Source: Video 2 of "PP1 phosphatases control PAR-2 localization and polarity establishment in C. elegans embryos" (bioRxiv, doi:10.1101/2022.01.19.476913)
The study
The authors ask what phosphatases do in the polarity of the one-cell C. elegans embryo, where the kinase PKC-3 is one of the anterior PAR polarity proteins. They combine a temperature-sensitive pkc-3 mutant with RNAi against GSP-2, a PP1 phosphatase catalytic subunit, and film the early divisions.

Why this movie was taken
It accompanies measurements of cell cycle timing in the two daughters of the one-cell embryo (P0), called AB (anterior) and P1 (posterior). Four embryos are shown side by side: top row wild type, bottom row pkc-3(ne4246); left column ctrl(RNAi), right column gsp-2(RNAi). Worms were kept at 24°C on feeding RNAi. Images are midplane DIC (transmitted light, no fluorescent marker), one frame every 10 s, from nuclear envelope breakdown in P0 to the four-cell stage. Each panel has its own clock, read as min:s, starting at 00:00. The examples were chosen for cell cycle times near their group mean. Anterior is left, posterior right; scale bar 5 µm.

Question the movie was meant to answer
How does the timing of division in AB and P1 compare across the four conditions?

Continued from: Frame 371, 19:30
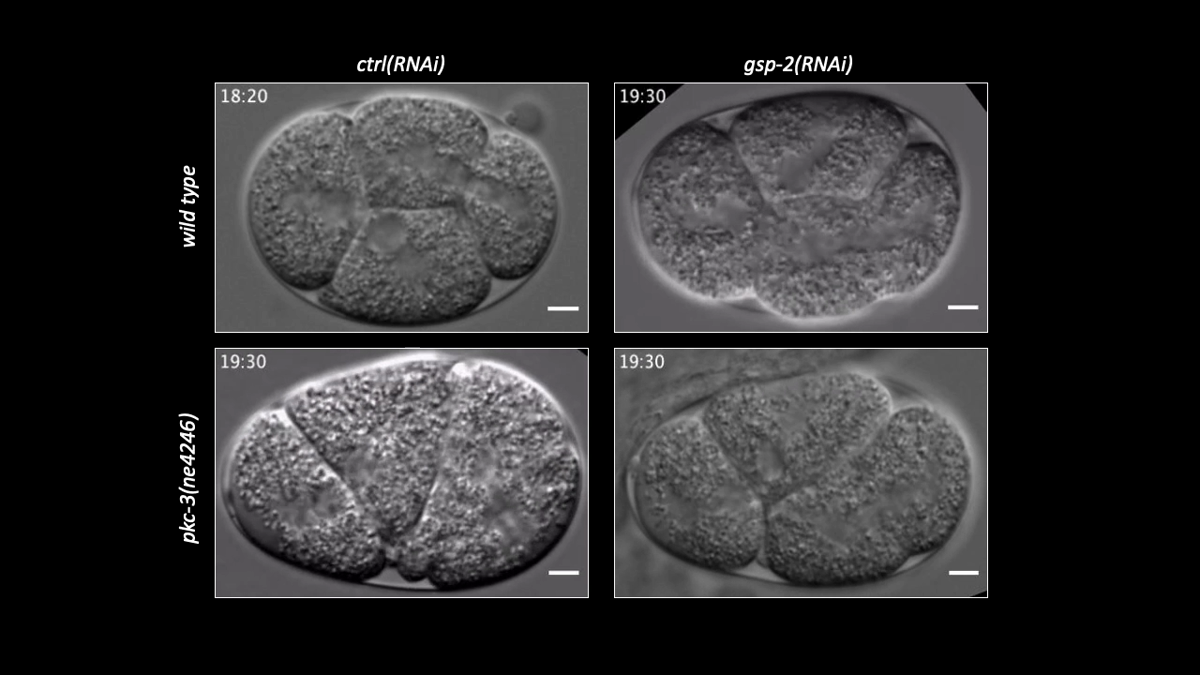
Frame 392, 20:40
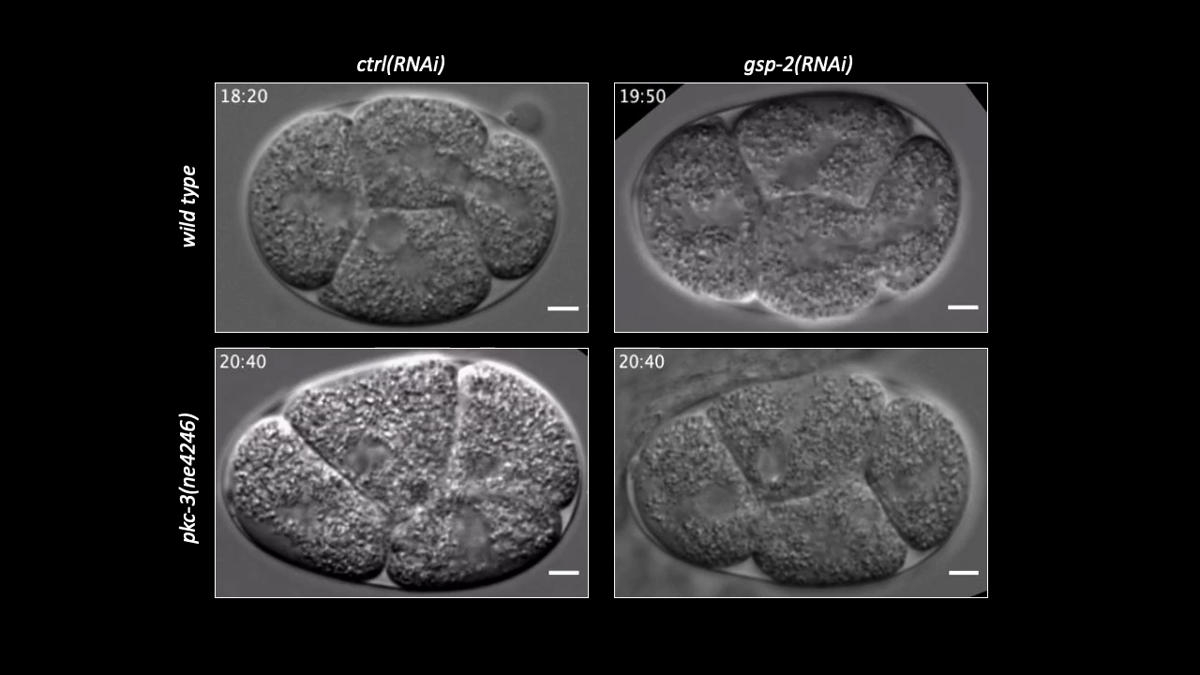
P1 completes cytokinesis in both mutants, bringing them to four cells, but along different axes. In the pkc-3 control, P1's posterior crease extends across the cell as a boundary by 20:00, removing the earlier doubt that it was a furrow. AB's boundary neared closure at about 19:30, so near-synchrony still fits. The new boundary runs roughly along the embryo's long axis, leaving P1's daughters side by side across it. ABp's tip withdraws, and one P1 daughter comes to meet ABa. Crowding in the eggshell could have skewed P1's spindle, since losing anterior PARs usually favours axial spindles.

In the double-depleted embryo, P1's furrow cuts across quickly between 19:40 and 20:00, separating EMS from P2 in a wild-type-like diamond. ABp's nucleus was already distinct by 19:30, before this cleavage, which again supports partly restored asynchrony.

The gsp-2(RNAi) wild type deepens P1's furrow until its sequence is held at 19:50, before a complete EMS-P2 boundary is visible.

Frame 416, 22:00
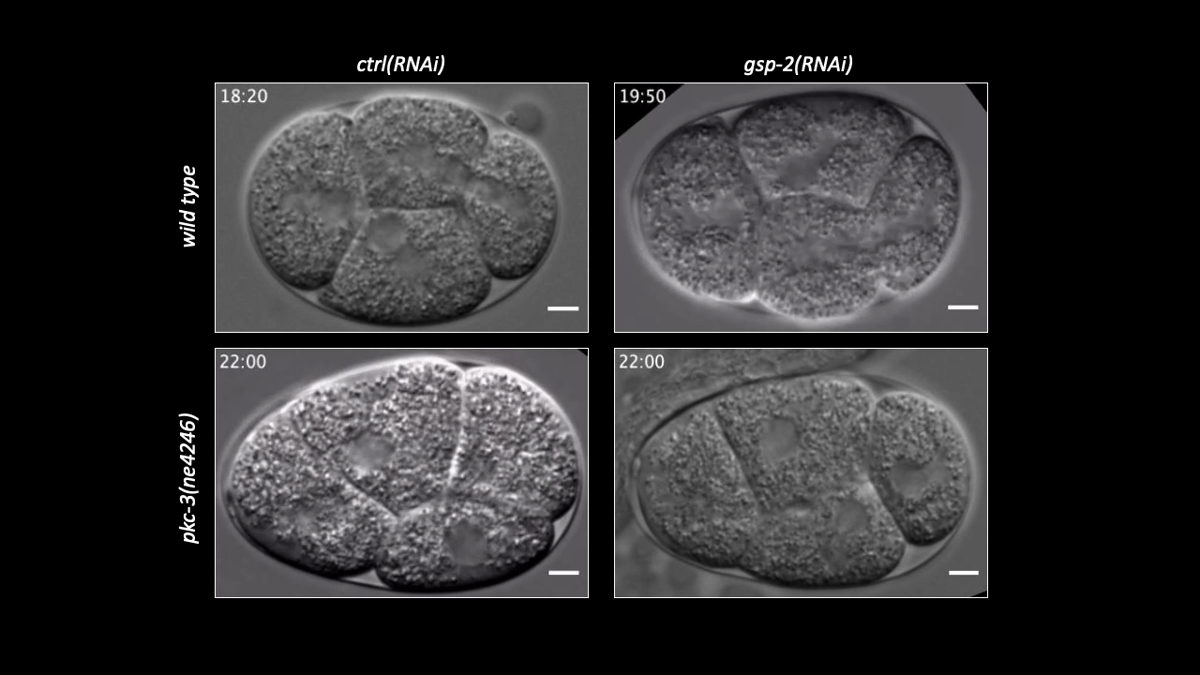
Both mutants are now in four-cell interphase, and their daughter nuclei grow as the envelopes import protein, probably during the next S phase. In the pkc-3 control, ABp's nucleus and that of one P1 daughter swell and round up side by side and are similar in size by 22:00. This fits AB and P1 having left mitosis nearly together, although the other P1 daughter's nucleus is not clearly resolved.

In the double-depleted embryo, ABp's nucleus rounds and moves away from the ABa boundary toward cell centre. EMS has a small round nucleus beside the P2 boundary from about 20:40, which grows through 22:00 but stays smaller than ABp's, whose nucleus appeared more than a minute before it; P2's clearing remains less defined. AB's daughters therefore still seem to be ahead. ABa's clearing fades, probably through focus, since mitosis this soon is unlikely.

The notches between ABa and its neighbours become shallower in both mutants, especially the control, as cells press together after cytokinesis, probably through relaxing cortical tension and adhesion. The wild-type sequences remain held.

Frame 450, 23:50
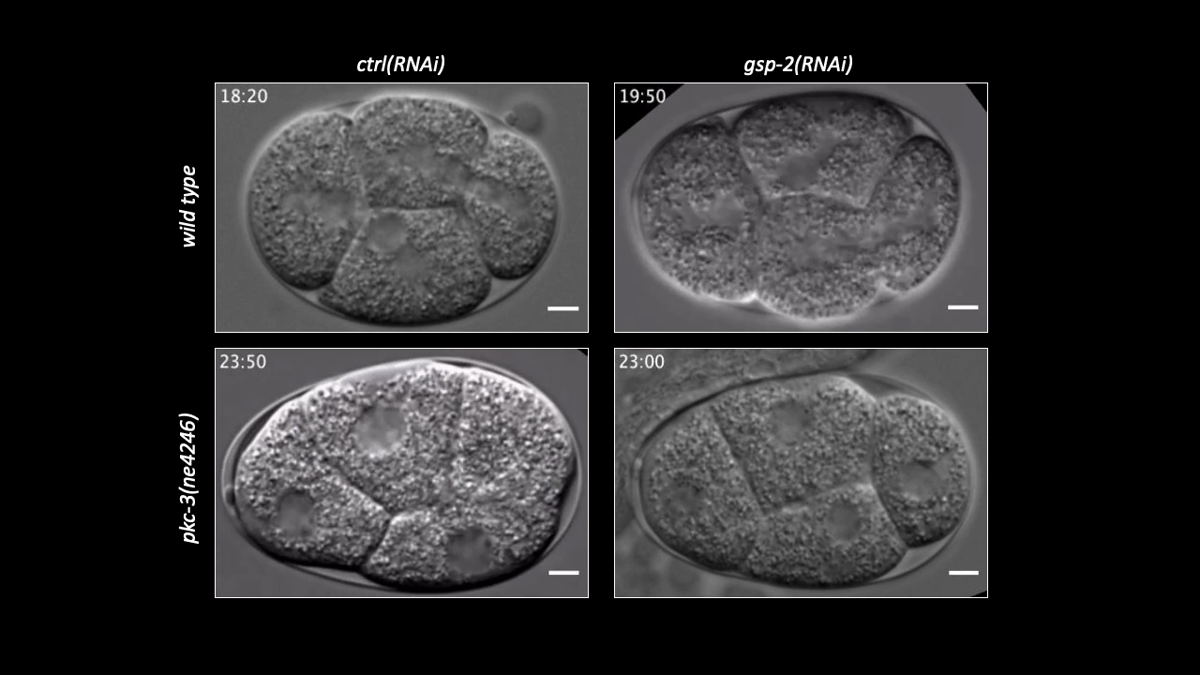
Both mutants stay in four-cell interphase, with nuclei still rounding as import and probably DNA replication continue. In the pkc-3 control, ABa's nucleus becomes distinct at about 22:30-22:50, joining those of ABp and one P1 daughter. The other P1 daughter shows only a vague clearing beside its membrane, so nuclear timing cannot be compared across all four cells. ABp's nucleus lies nearer the outer cortex by 23:50, but its neighbouring membrane fades and gaps open around the embryo at the same time, so a change of focus or tilt may explain the shift.

In the double-depleted embryo, ABa's nucleus returns by about 22:50, supporting focus drift rather than mitosis. EMS and P2 now have clearer nuclei, completing the set before the sequence is held at 23:00.

The furrow lags remain the best readout: AB leads P1 by roughly 2 min in the wild-type control, 3 min with gsp-2(RNAi), 30 s in pkc-3, and nearly 2 min in the double-depleted embryo. This fits GSP-2 opposing residual PKC-3 activity, though single embryos cannot establish that mechanism.

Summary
The one-cell embryo uses cortical PAR polarity to make two daughters with different cell cycles. In wild type, AB receives more mitotic activators, while a stronger replication checkpoint delays P1 (known from other work, PMC7859328). All four P0 embryos passed from nuclear envelope breakdown (00:00) into anaphase by 02:40. The wild-type control furrowed from about 03:00; the pkc-3 control only dented from about 04:10 and visibly furrowed after 04:30. All had two interphase daughters by 07:20. As P0 finished dividing, P1's centrosomal clearing flattened across the long axis in both wild types and the double-depleted embryo but not in the pkc-3 control, the first sign that posterior character was restored. Nuclei then swelled, probably while replicating DNA, until about 13:40, when AB's envelope broke down first in both wild types. AB furrowed near 16:00 (wild-type control), 16:20-16:30 (gsp-2) and 17:40 (both mutants). P1 followed near 18:00, 19:20-19:30, 18:10 and 19:30 respectively. Dividing AB cells slid one daughter over P1 inside the eggshell. The wild-type control and double-depleted embryo formed diamond-like four-cell embryos, whereas the pkc-3 control formed an altered arrangement. The gsp-2 sequence stopped with P1 still cleaving.

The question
Partly answered. The order is clear for these four embryos, but there is only one per condition, each chosen for timing near its group mean. By furrow onset, AB leads P1 by about 2 min in the wild-type control, 3 min with gsp-2(RNAi), 30 s in pkc-3 and nearly 2 min in the double-depleted embryo. Loss of the smooth nuclear area gives the same ranking: roughly 1.5 min (AB 13:40, P1 15:10-15:20), 2.5 min (13:40-14:00, 16:20-16:30), little difference in pkc-3 (both ragged by about 15:00), and 1.5 min in the double-depleted embryo (about 15:00, 16:30-16:40). At 18:10, P1 has cleaved in the wild-type control; AB and a faint P1 furrow coexist in the pkc-3 control; and only AB furrows in the double-depleted embryo. GSP-2 depletion therefore largely restores asynchrony in the mutant. The companion GFP::PAR-2 movie (Video 1) supports a polarity route: PAR-2 extends onto the anterior cortex in pkc-3 but is confined to the posterior after gsp-2(RNAi).

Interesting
1. GSP-2 depletion lengthens P1's lag by about 1 min in wild type, where PAR-2 is already posterior, and 1.3 min in pkc-3. It might slow P1 independently of PKC-3 as well as restoring polarity through residual kinase. Confidence is low to moderate. Test: gsp-2(RNAi) in embryos fully lacking PKC-3, or with the checkpoint kinase CHK-1 removed, while imaging PAR-2 and PLK-1.

2. The first division plane lies at about 56% of embryo length in both the wild-type and pkc-3 controls (07:20), yet their asynchrony differs. Size contributes to asynchrony in other work, but equalising the daughters does not explain all of it (PMC7972452), so inherited factors probably account for much of the loss here. Confidence is low, because the mutant's anterior taper distorts volume. Test: measure 3D volumes and PLK-1 partitioning in all four conditions.

3. In the pkc-3 control, P1's daughters lie side by side across the long axis (23:50), whereas the double-depleted embryo places EMS before P2. P1 spindle orientation may have been rescued too, or eggshell crowding may have skewed it. Confidence is moderate for the geometry, low for the cause. Test: image labelled spindles in many embryos, with and without eggshells.

